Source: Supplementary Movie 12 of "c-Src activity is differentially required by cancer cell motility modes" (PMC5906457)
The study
The authors change Src activity in human A375 melanoma cells (BRAF V600E mutant) with inhibitors or Src mutants, and film how the cells move on adhesive glass, on non-adhesive glass, in collagen and under tight confinement. Under confinement these cells can form blebs, which are bulges of plasma membrane pushed out by internal pressure; a very large, persistent one is called a leader bleb.

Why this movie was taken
It follows myosin in a confined cell expressing constitutively active Src. The live A375 cell is held under a slab of PDMS, about 3 µm above the glass. Two grey panels show the same cell: left, EGFP-c-Src Y529F (the active mutant itself); right, FusionRed-RLC (myosin regulatory light chain, reporting where myosin is). Spinning disk confocal, central Z-section. The printed clock runs from 0 to 198 min over 100 frames, about 2 min apart. No scale bar is visible in the frames seen.

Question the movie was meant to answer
Where are active Src and myosin in a confined cell, and how do the cell's shape, blebs and position behave over time?

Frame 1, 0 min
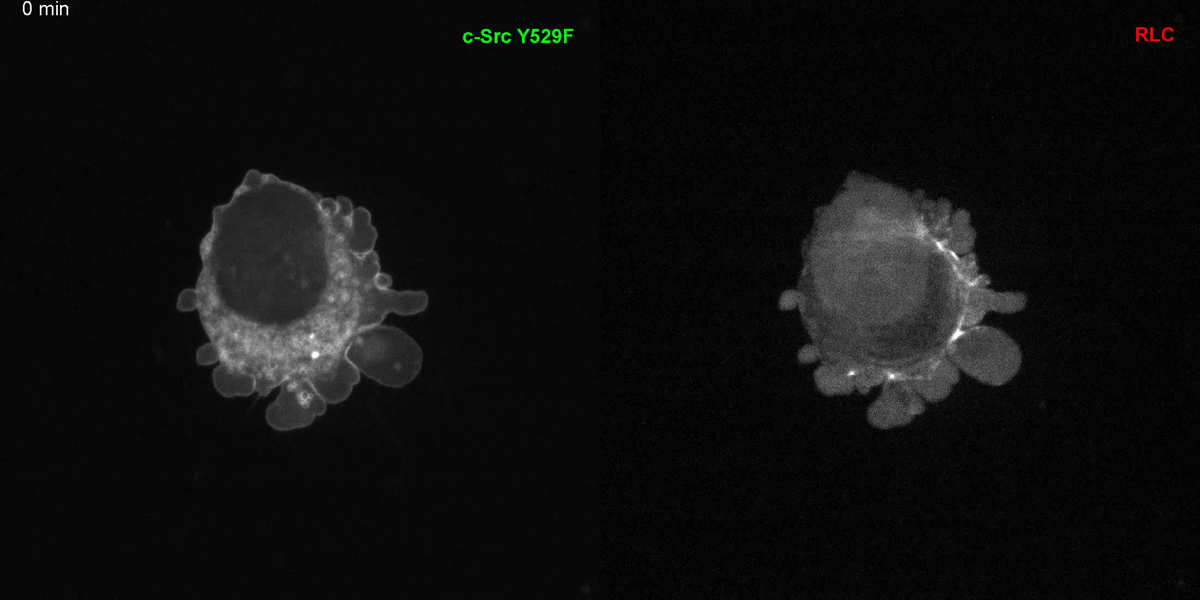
This A375 melanoma cell, squeezed to about 3 µm, is a pressurised bag of cytoplasm enclosed by plasma membrane and an actomyosin cortex. Myosin II contracts the cortex and raises pressure; where membrane detaches or cortex tears, cytoplasm pushes out a bleb. In other work, blebs usually regrow a cortex and retract, whereas a leader bleb persists, with cortical actomyosin flowing toward its neck, and can carry a confined cell forward without strong adhesion. c-Src is anchored to membranes by its lipidated N-terminus; Y529F removes the inhibitory tail phosphorylation, keeping the kinase active. The movie asks whether such a cell builds a leader bleb and moves.

At the start it is contractile but not committed to one direction. Many blebs surround the cell body, and none dominates, though one large rounded bleb has a narrow neck. Active Src outlines the body and bleb membranes and fills granular structures beside the nucleus, probably endosomes or Golgi-derived vesicles, while largely sparing the nucleus. RLC is diffuse in the cytoplasm, blebs and nuclear region, but concentrates in cortical streaks along the body edge at the bases of blebs, including that neck. Myosin is therefore enriched behind the blebs rather than around their rims, consistent with contraction there driving cytoplasm outward. One frame cannot show which blebs are growing or retracting.

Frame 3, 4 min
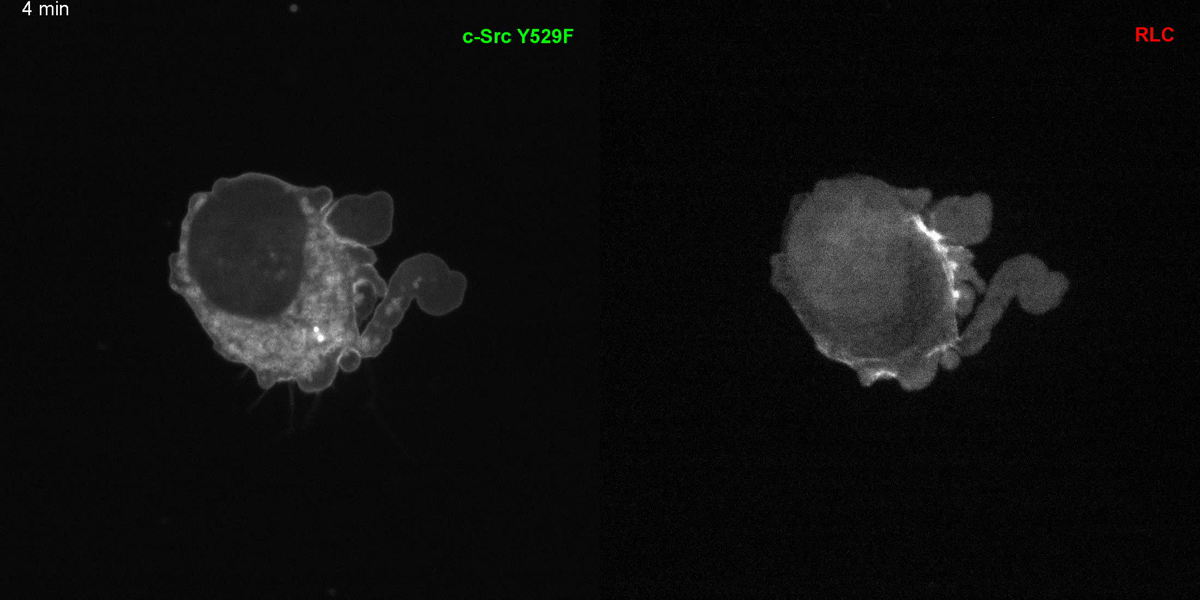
The cell is cycling large blebs rather than sustaining one. The big rounded bleb present at the start had largely shrunk by 2 min, while a long, constricted bleb shot out farther along the same flank. By 4 min a shorter, rounded bleb occupies that second site, and another long, bent one extends near the first. Two-minute sampling is too coarse to say whether the rounded bleb is a shortened remnant or a new one.

The choice of site is becoming less random: blebs have become sparse on the nuclear side, and the large ones emerge from the opposite flank, where RLC has gathered into a brighter, flatter cortical band. Contraction there probably both drives cytoplasm outward and pulls blebs back. RLC remains diffuse inside the long blebs, so they show no obvious myosin-rich cortex. Active Src outlines them, and Src-positive granules have entered the newest one's stalk, showing that organelles can follow the cytoplasm. Thin Src-labelled threads along the lower edge are probably retraction fibres. The body shifts slightly away from the large blebs, so they are not pulling it forward.

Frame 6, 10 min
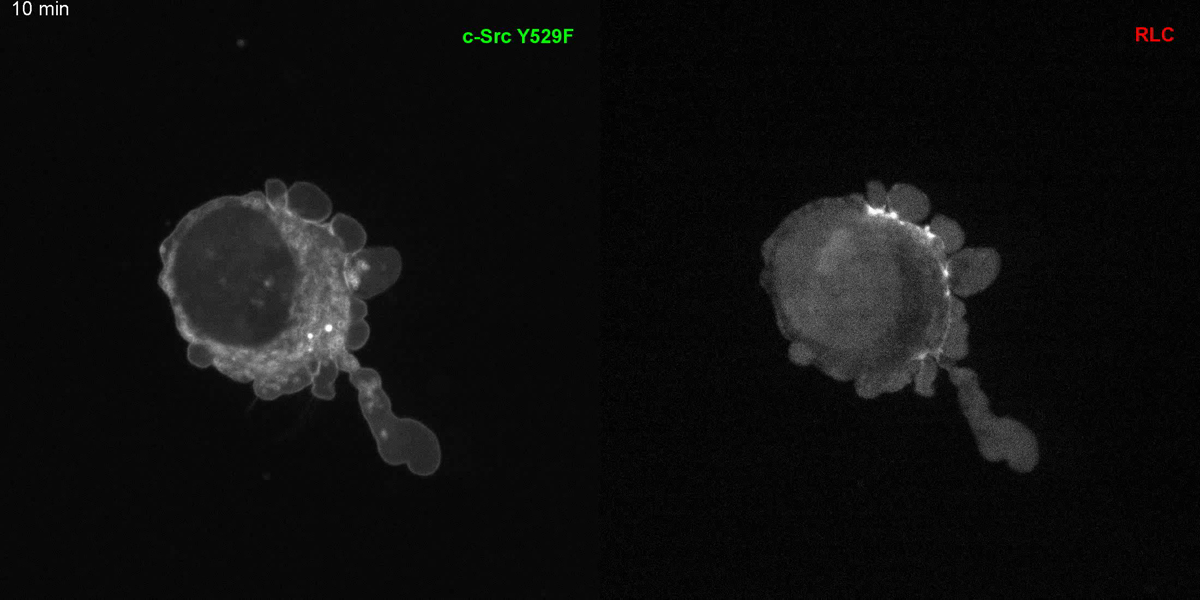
The cell keeps contracting but still spreads its pressure over many short-lived blebs instead of one leader bleb. At 6 min two long blebs project from the myosin-rich flank; by 8 min large blebs stand at shifted positions, and by 10 min a new one, more than half a body width long, has shot from the lower end of that flank, where only small blebs stood 2 min earlier. Such speed fits cytoplasm forced through a weak spot better than actin polymerisation.

The mid-flank bleb is probably a single bleb retracting: it shrinks from 6 to 10 min while its Src-positive granules end up near its neck. Other granules have entered the new bleb.

RLC persists as an arc along this flank, with its brightest patches shifting among bleb bases, while the patch on the lower edge fades. The contractile side therefore outlasts individual blebs. The body moves only slightly away from them, so this activity yields little net migration.

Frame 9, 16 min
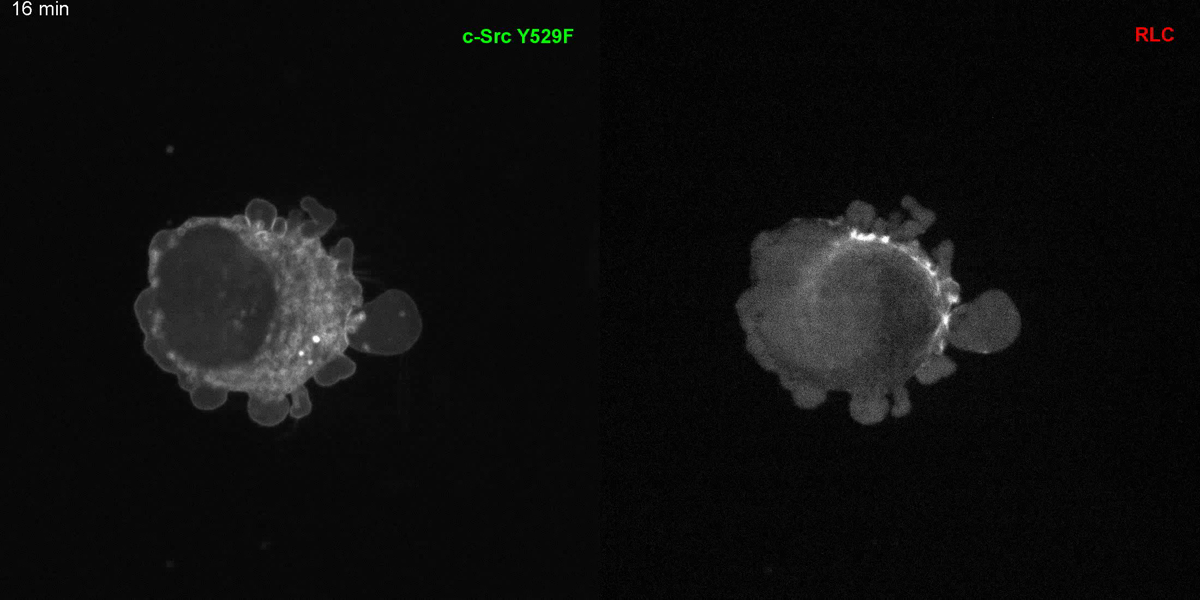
The cell still does not stabilise a leader bleb, but its contractility is becoming focused at a persistent neck. The lower-flank bleb lengthened further by 12 min, with a wide base that admitted Src-positive granules, then became shorter and broader by 14 min. A rounded bleb with a pinched neck occupies nearly the same site at 16 min, probably the same bleb partly retracted, though a replacement is possible. RLC gathers into a bright spot at this neck from 14 min, while the bleb stays largely diffuse, so myosin is probably constricting its base rather than squeezing its whole surface. A second long bleb, on the upper flank, appeared by 12 min and was gone by 14.

By 16 min blebs also fringe the nuclear side, which was nearly smooth, although the RLC arc remains on the opposite flank. Pressure from that contraction has probably spread through the cytoplasm and opened weaker cortex at a distance. The nucleus moves slightly toward these new blebs, but the myosin-rich edge barely advances, so there is still little net migration.

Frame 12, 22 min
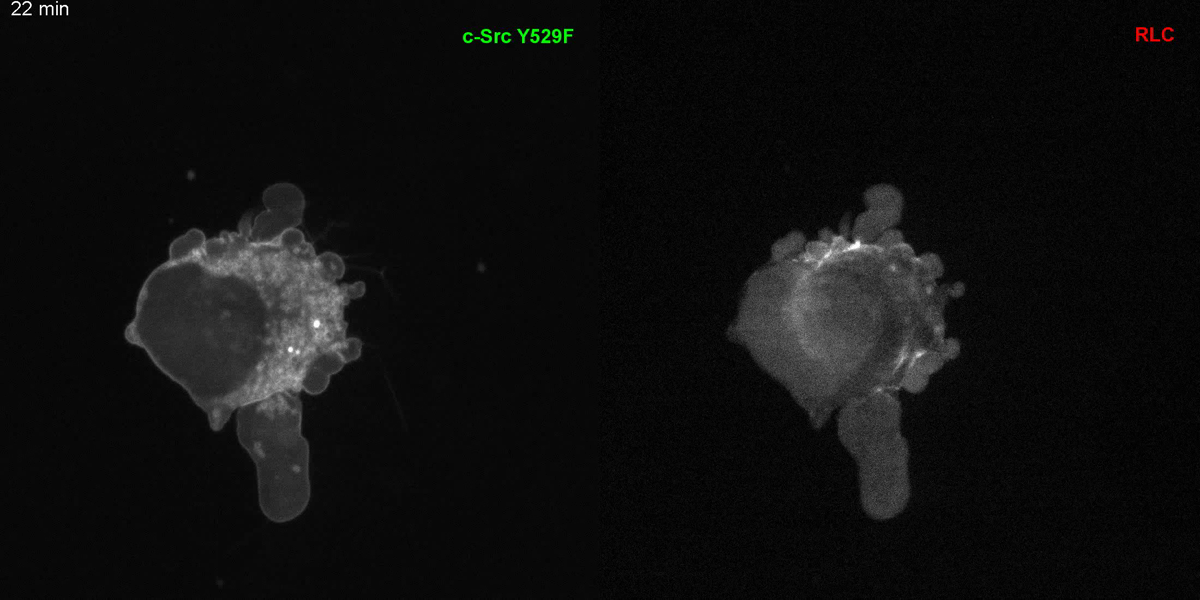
The cell releases its pressure through a new weak point, then partly takes the cytoplasm back. By 18 min the necked flank bleb has collapsed, and a beaded bleb at least about as long as the body (its tip reaches the field edge) has shot from the lower edge, where only small blebs stood. The nuclear-side blebs are gone too, perhaps because this outlet relieved pressure there.

A small bleb left near the old neck carries an RLC-lined rim at 18 min, whereas the large blebs look diffuse; this fits myosin joining a rebuilt cortex to retract the membrane. The long bleb then shortens and thickens through 22 min. RLC appears weakly at its base from 20 min, and Src-positive granules crowd into its widened base.

By 22 min the flank's RLC arc has broken into patches and inner streaks, while the upper part persists and another bleb extends there. The bright granules, the granular cytoplasm and the RLC arc have also turned together, by roughly 50-75° counterclockwise since the start, so much of the arc's shift is probably rotation of the body with its contents rather than myosin assembling at new sites. The nuclear lobe stays RLC-poor at its edge and the body moves little, so there is still no stable leader bleb.

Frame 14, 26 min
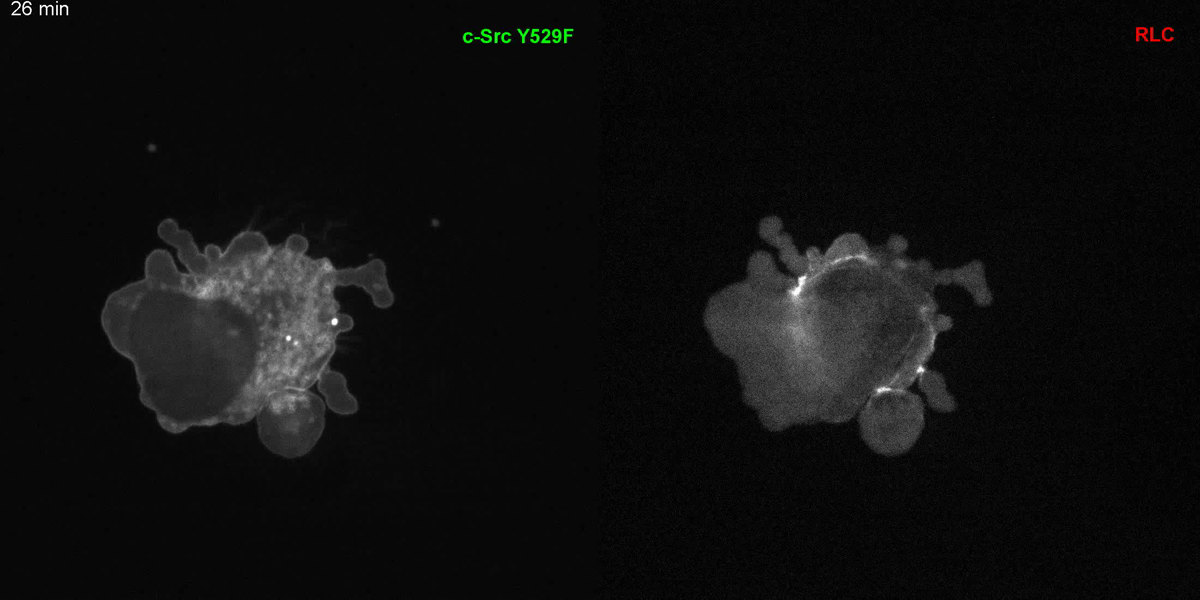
The cell is reclaiming its large outlet while redirecting some cytoplasm toward the nuclear side. The lower-edge bleb keeps retracting, from a broad finger at 24 min to a sphere on a tight neck at 26 min, as RLC sharpens from a faint line into a bright bar across its base. The rounded bleb stays diffuse for RLC, which supports constriction at the neck rather than contraction of its whole surface. Src-positive granules crowd that neck, with fewer beyond it.

The flank's broken RLC arc was only a brief rearrangement: by 24 min it has re-formed as long cortical lines, and by 26 min its brightest spots sit at bleb bases and where the nuclear lobe meets the body. Thin beaded blebs still emerge from this flank.

The RLC-poor nuclear lobe bulges outward by 26 min, with a broad bleb at its edge, probably because pressure found weaker cortex there. It lacks a persistent neck, so it is not yet a leader bleb, and the body has moved little.

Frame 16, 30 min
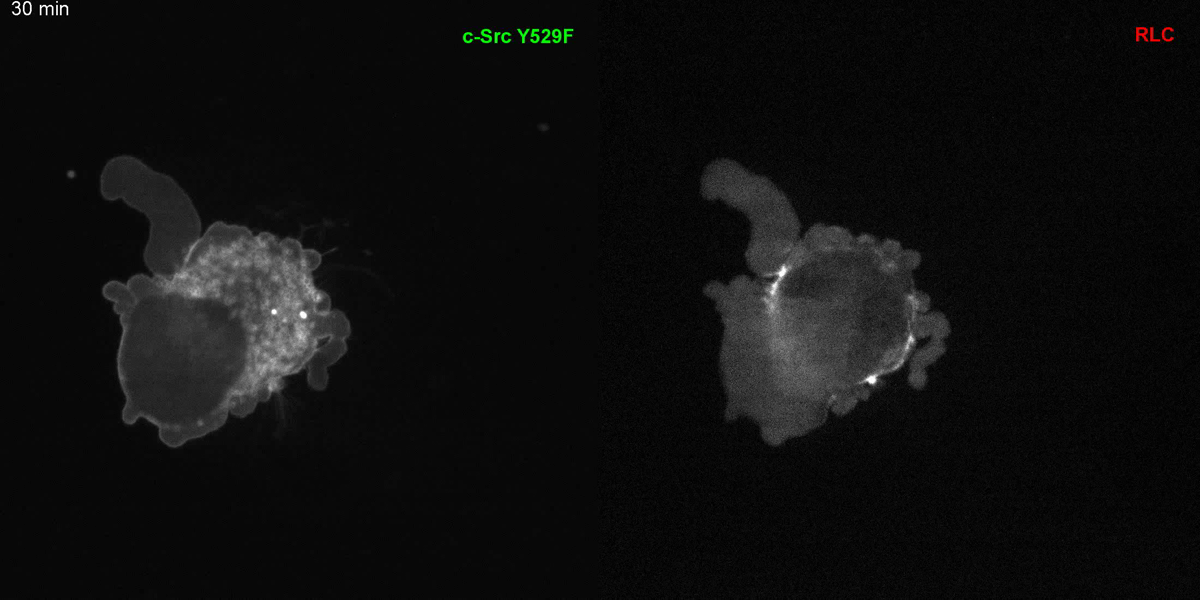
The cell closes one outlet as it opens another, so its large protrusions remain sequential and short-lived. The necked lower-edge bleb has shrunk by 28 min, drawing its Src-positive granules back toward the body, and is gone by 30. RLC still forms a bright spot near that site, so myosin outlasts the bleb it probably helped withdraw.

By 28 min a long, bent bleb has shot from the myosin-rich shoulder near the nuclear lobe, either as a new bleb or from the thin beaded one there. It contains almost no Src-positive granules, perhaps because its neck was too narrow to admit them. By 30 min it has a rounder base against the RLC-bright notch, and RLC stays diffuse inside it.

RLC also runs from the notch as a diffuse band across the clear area, about twice as bright as in the outer lobe. A contractile boundary therefore probably lies between body and lobe, and the clear area may combine the unlabelled nucleus with organelle-poor cytoplasm. The broad bulge has flattened, so the outflow there was transient. The myosin-rich flank draws in slightly without advance of the clear side, although the body centre has drifted slowly that way by about a third of its diameter since the start.

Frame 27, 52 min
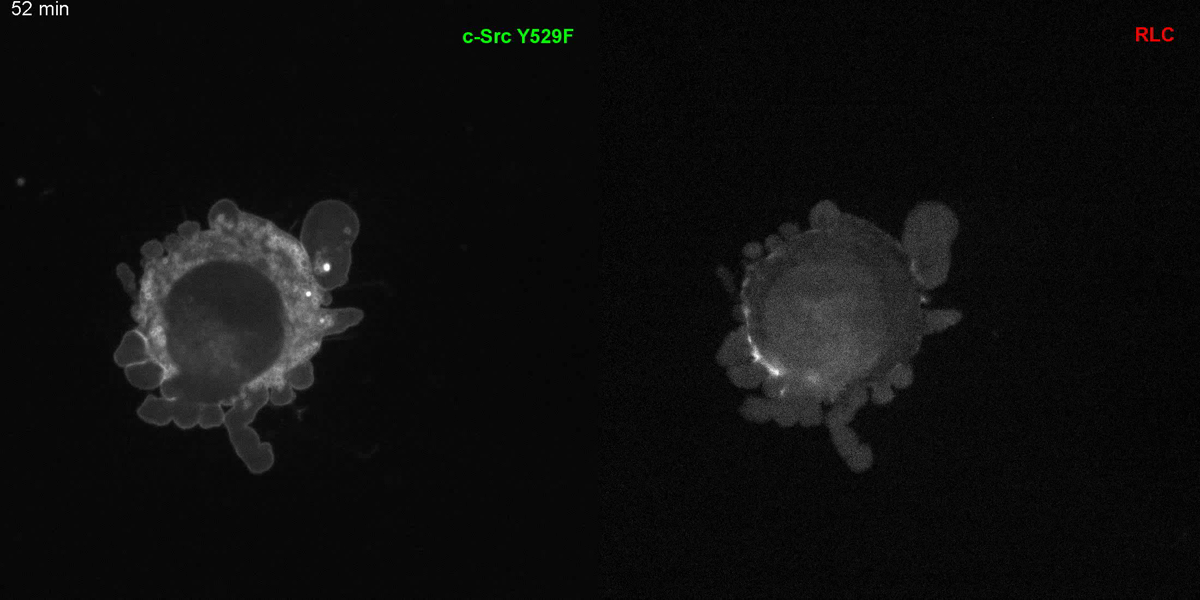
The cell reclaims its clear lobe and loses its earlier polarity. Through 46 min RLC still marks the body edge and its notch with the RLC-poor lobe, and the RLC band across the clear area stays about twice as bright as the outer lobe. By 48 min a round, probably nuclear disc sits within the granular body, leaving a small organelle-poor remnant, and by 52 min it is nearly central, ringed by Src-positive granules. The lobe was therefore probably a very broad, weak-cortex protrusion with a myosin-lined base, emptied by contraction there; redistribution of pressure could also have contributed.

By 52 min RLC is brightest at bleb bases near the former lobe, while the old myosin-rich flank has faded. Since the start the two brightest granules have turned about 90° counterclockwise, mostly before 32 min, and the RLC arc has turned the same way. The contractile side thus travelled largely with the rotating contents.

Long blebs still come and go: two on opposite sides at 38 min were shorter and rounder by 40. The large bleb at 52 min, probably the long one of 48 shortened, has taken in a bright Src-positive granule. Since 30 min the cell as a whole has barely moved.

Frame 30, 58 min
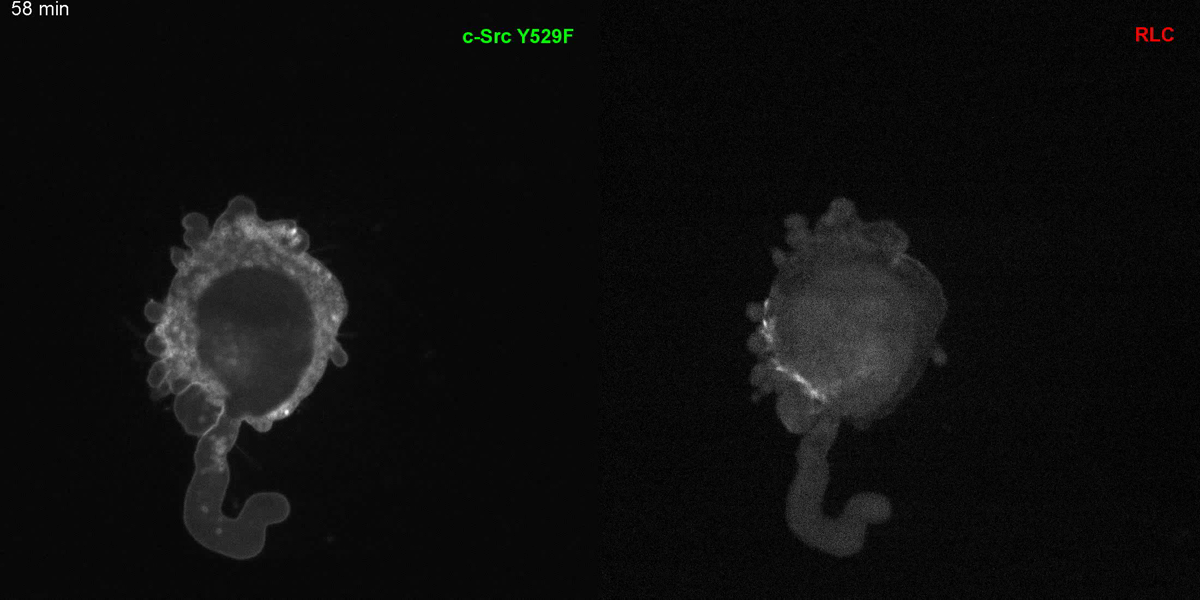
The cell is now repeatedly using its myosin-rich lower edge as its main outlet, but still with short-lived blebs. A long straight bleb projects there at 54 min and the nucleus tapers toward its base, probably drawn by the outflow. By 56 min only a large rounded bleb and shorter fingers remain and the nucleus is blunter. By 58 min a bent bleb, roughly a body width long, has shot out beside the shrinking rounded one. Src-positive granules fill its stalk while the nucleus points toward the neck without entering, probably because it is too large and stiff.

RLC stays concentrated beside this outlet, forming a bright streak at the bleb bases from 54 to 58 min, but is diffuse in the long blebs. Contraction there probably both feeds new blebs and withdraws old ones. Meanwhile the upper bleb rounds up and shrinks almost completely by 56 min, its bright granule returning to the body. The opposite flank becomes smoother, and the body shifts slightly toward it, away from the myosin, still without a leader bleb.

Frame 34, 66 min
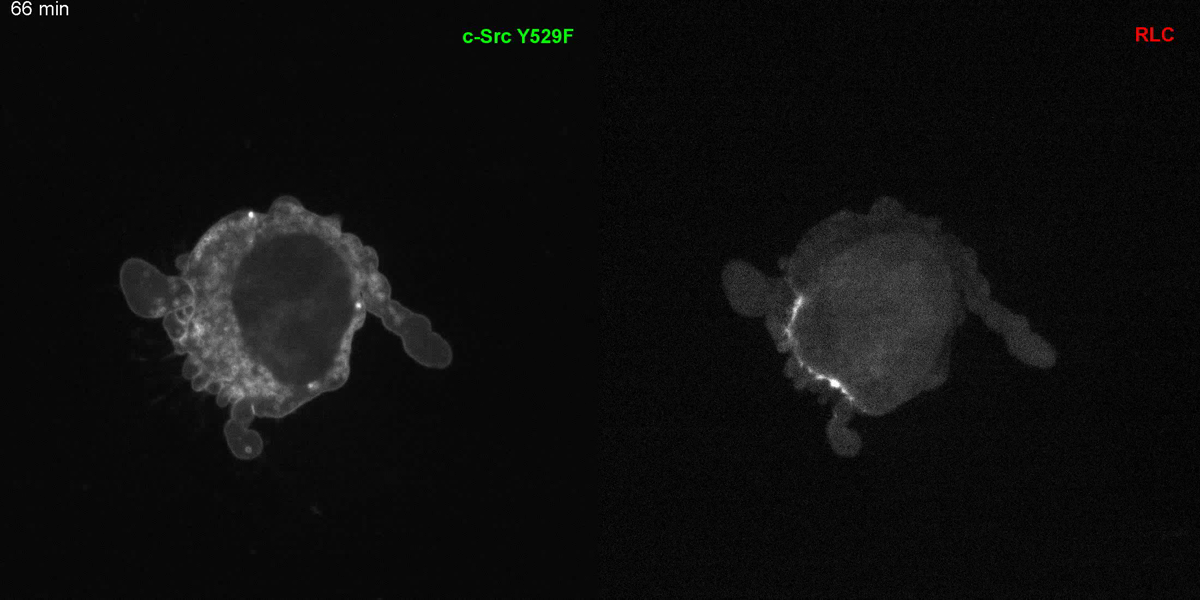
The cell takes back its lower outlet, then vents elsewhere while myosin consolidates on one side. The bent bleb becomes shorter and much broader by 60 min, then round by 62, with RLC arched along the adjoining body edge and across its base. By 64 min it is gone, and a slimmer bleb projects nearby with the nucleus tapering toward it. By 66 min this one is a short, necked remnant. A long bleb on the upper part of the myosin-rich flank likewise appears by 64 min and is short and rounded by 66.

At 66 min a beaded bleb carrying Src-positive granules also emerges opposite the RLC arc, probably because pressure found weak cortex there. The arc is now brighter and longer, with granular cytoplasm packed between it and the nucleus. Nucleus and body have shifted modestly away from it, as rear contraction could produce, but returning bleb cytoplasm may contribute. No bleb has persisted to lead.

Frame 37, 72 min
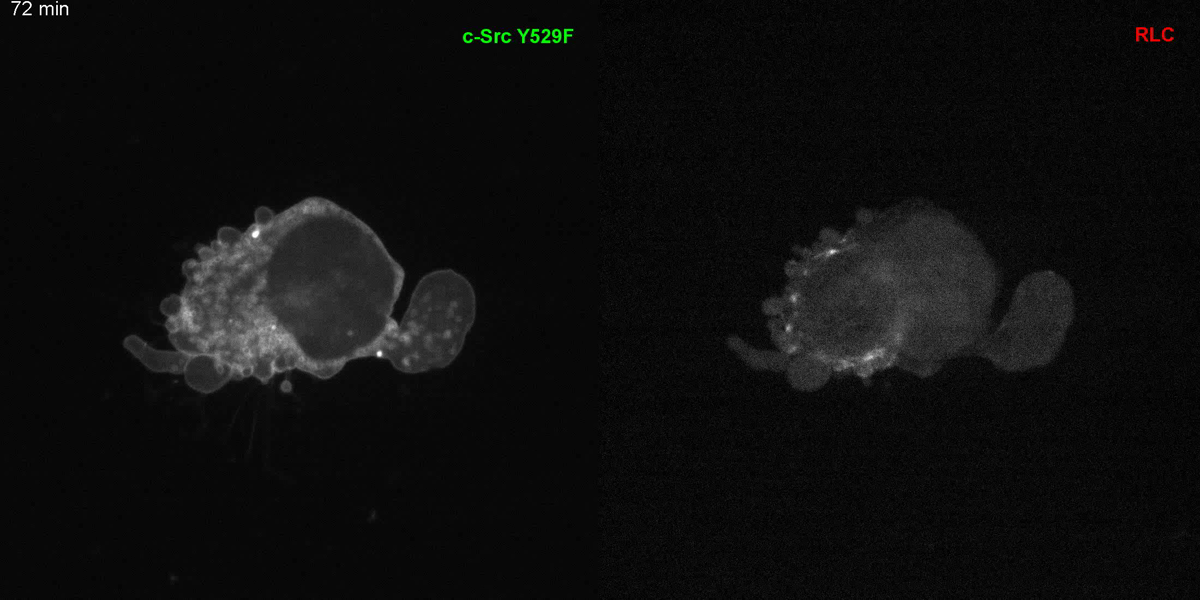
The cell re-establishes a front–rear axis and vents mainly through one bleb opposite its myosin. The beaded bleb lengthens and bends by 68 min, admitting Src-positive granules. It then shortens and broadens, but by 72 min it is still large and holds many granules. Unlike earlier necked blebs, its base gains no bright RLC, so weak constriction there may keep the outlet open. The shortening could still be early retraction, so this is only a candidate leader bleb.

RLC remains on the far side, but its continuous arc breaks into patches at the bases of many small blebs around the granule-rich end. Contraction there probably drives cytoplasm and the nucleus toward the RLC-poor side, where the nucleus now presses against a smoother edge. The lower edge draws in, leaving Src-labelled threads, probably retraction fibres, while the granule-rich end barely advances. The body has therefore mainly elongated and rearranged its contents, with little net migration.

